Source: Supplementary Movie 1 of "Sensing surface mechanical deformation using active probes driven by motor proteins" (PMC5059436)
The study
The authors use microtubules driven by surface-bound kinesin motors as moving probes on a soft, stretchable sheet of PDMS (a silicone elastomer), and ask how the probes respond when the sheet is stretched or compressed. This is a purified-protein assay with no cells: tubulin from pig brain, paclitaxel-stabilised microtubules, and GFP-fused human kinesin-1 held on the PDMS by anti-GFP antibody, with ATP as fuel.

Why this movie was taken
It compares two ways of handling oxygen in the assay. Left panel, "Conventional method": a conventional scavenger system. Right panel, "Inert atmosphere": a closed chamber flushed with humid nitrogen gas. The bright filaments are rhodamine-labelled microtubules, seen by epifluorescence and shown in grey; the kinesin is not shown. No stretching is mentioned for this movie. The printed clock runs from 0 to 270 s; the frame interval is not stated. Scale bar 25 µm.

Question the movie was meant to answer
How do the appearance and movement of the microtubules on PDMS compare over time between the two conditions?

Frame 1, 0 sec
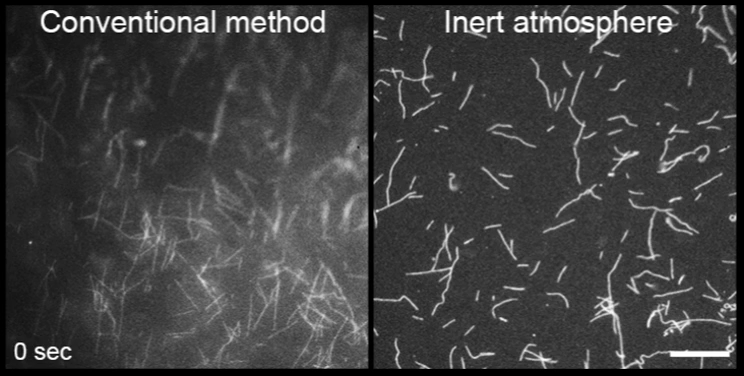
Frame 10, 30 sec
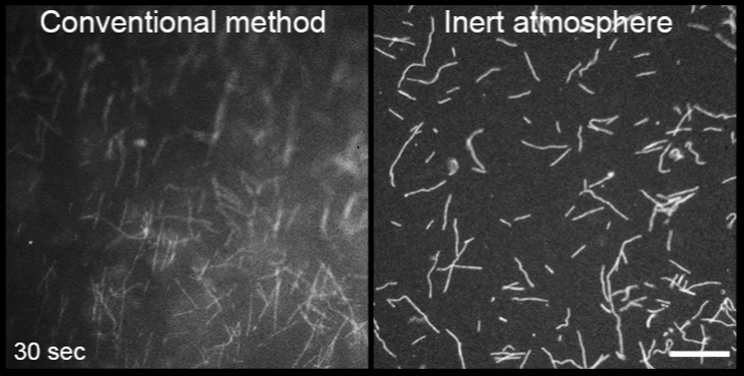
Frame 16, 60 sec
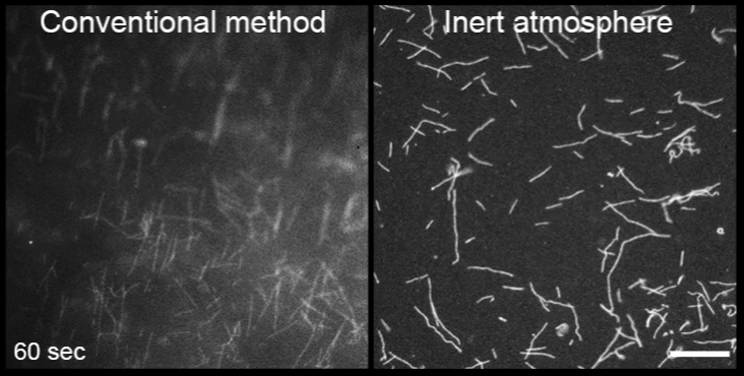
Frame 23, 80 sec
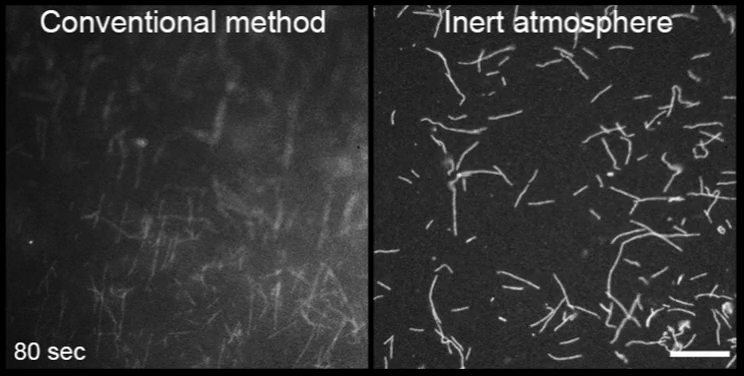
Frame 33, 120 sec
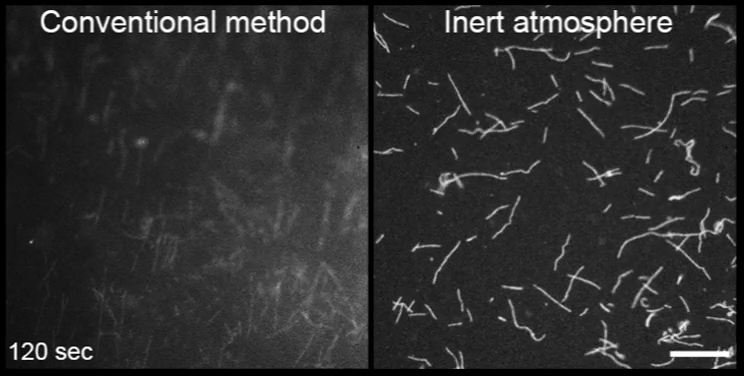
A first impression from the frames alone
A hook straightens, glides, then closes into a ring whose circumference about matches the filament's own length. Earlier notes measured a glider of about 10 µm that becomes a ring about 3 µm across by 60 s. A circle 3 µm across has a perimeter of about 9.4 µm, so the ring could be one turn of a single filament. That bend is very tight for a stiff microtubule. The ring stays in place, but its outline changes between round, angular and open from 60 to 90 s. At 0.4 µm/s one turn would take about 25 s, so it may be spinning with its front following its tail, rather than stalled. Coarse 10 s sampling cannot separate these.

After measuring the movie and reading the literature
One gliding microtubule coils, straightens, then recoils
In one case in one movie, what looks like a single microtubule of about 10 µm starts as a small ring, opens and glides straight, then winds itself up without slowing into a tighter ring of more than one turn; whether that ring keeps turning could not be shown.

A microtubule gliding on kinesin follows its leading tip, so a closed ring means that the tip turned hard enough to meet its own tail. The first reader saw a hook straighten, glide and close into a ring. This is one filament in one movie. Two parts of the reading did not hold. The later ring's circumference is not the filament's length, and steady spinning failed its test: a stub moves from about 40 to 140 degrees over two steps, but is back near 140 two steps later, where constant turning predicts about 138 degrees each time. Aliasing at 10 s leaves the matter open.

What is seen: a ring at 0 to 20 s at the panel edge, a hook at 30 s, a straight filament at 40 s, a curled front at 50 s and a closed ring from 60 s. Integrated fluorescence matches one filament of about 10 µm in the hook, straight and P states and most ring frames; one frame is high at 12.9 µm. Synthetic blurred coils put the later ring's radius at about 0.85 to 1.0 µm, so the filament is wrapped about one and a half to two times. The earlier ring is wider, nearer one turn, but clipped.

Winding was not slow. Between 50 and 60 s about 10 to 12 pixels of tail were drawn in, against 9.7 for freely gliding neighbours. Once closed, the outline still changes (frames 21 and 23), which a fixed coil does not explain, but correlations with static specks do not separate the two.

The cause is untested. A tip pinned on a dead motor is a classic cause of spirals, and another filament later curls at the same spot. Yet this filament left one ring with no visible collision and made another about 7 µm away, without breaking; pinned microtubules elsewhere break often (PMC9719553), a comparison across preparations. I put an unpinned, self-following coil at about 50%, lasting pinning at 35% and a stall at 15%.

The clock has an error: an extra image stamped 80 s lies between 60 and 70 s, with normal gliding steps on both sides.

Neither of the two other movies opened showed the cycle, though the screen was weak; both show curled ends. The paper uses Movie 1 only for oxygen protection, and Figs 1 to 4 and 6 do not show rings in unstretched gliding. PMC9719553 is the nearest opened paper; spiralling is known there. What is left is one followed ring-straight-ring record on PDMS.

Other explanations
1. Leading tip held on a dead motor or defect, the body spiralling around it (about 35% as a lasting hold). For: nearly fixed centre; a long filament later curls at the same spot (frames 38-55); another recurrent curling site near x 450, y 173. Against: two sites for one filament; it left the first with no visible neighbour, though the panel edge hides part of the view; no break.
2. Ring stalled after closing (about 15%). For: stays in place; similar stub angle in frames 21 and 26. Against: frame 16 stub is elsewhere and frame 23 has a different outline.
3. Several filaments or a bundle (below 5%). For: brighter per pixel; 12.9 µm in frame 23. Against: the other ring frames equal one filament.
4. The frames 1-8 ring is a different filament from the later one (about 10%; panel edge). For frames 11 to 16 below 5%: position, speed and intensity connect.
5. Display, splice or focus artefact (below 3%): one mislabelled frame, but constant gliding step, no saturation.
(Items 1 and 2 compete with the unpinned coil; 3 to 5 are separate questions.)

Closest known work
Nearest opened: PMC9719553. Paclitaxel-stabilised microtubules on kinesin-1: pinned tips that can rotate make the filament spiral, others fishtail; high curvature also occurs without pinning. Same: single spiralling microtubules. Differs: glass, 2 s frames, about breaking. Left as new: one followed ring-straight-ring sequence on PDMS, with winding at gliding speed.
PMC12056559 (opened): simulated pinned filaments, mainly actin, forming rotating spirals and circles; cites earlier experiments on spiral defects and the bending of sliding microtubules. Differs: permanently pinned, simulated.
PMC8866476 (opened), PMC8287809 (opened): microtubule stiffness and gliding paths; nothing on single rings in the passages read.
From memory only, not opened: Ziebert, Mohrbach and Kulic on why microtubules run in circles (lattice hysteresis). Searches did not return it, so novelty against it is untested.

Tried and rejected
Stub-angle test for steady rotation: came out against it. Angular bright-arc readout: amplitude only 0.01-0.18, too weak. Frame-to-frame correlation against static specks: does not discriminate. Skeleton ends: the small ring fills in, so no usable ends for it. Ring detectors: mainly blobs or crossings, so no counts used. Fate after frame 27: at least two other filaments overlap the ring (16 µm equivalent at frame 27), so intensity is unusable; the later large loop seems to belong to a long filament from the left.

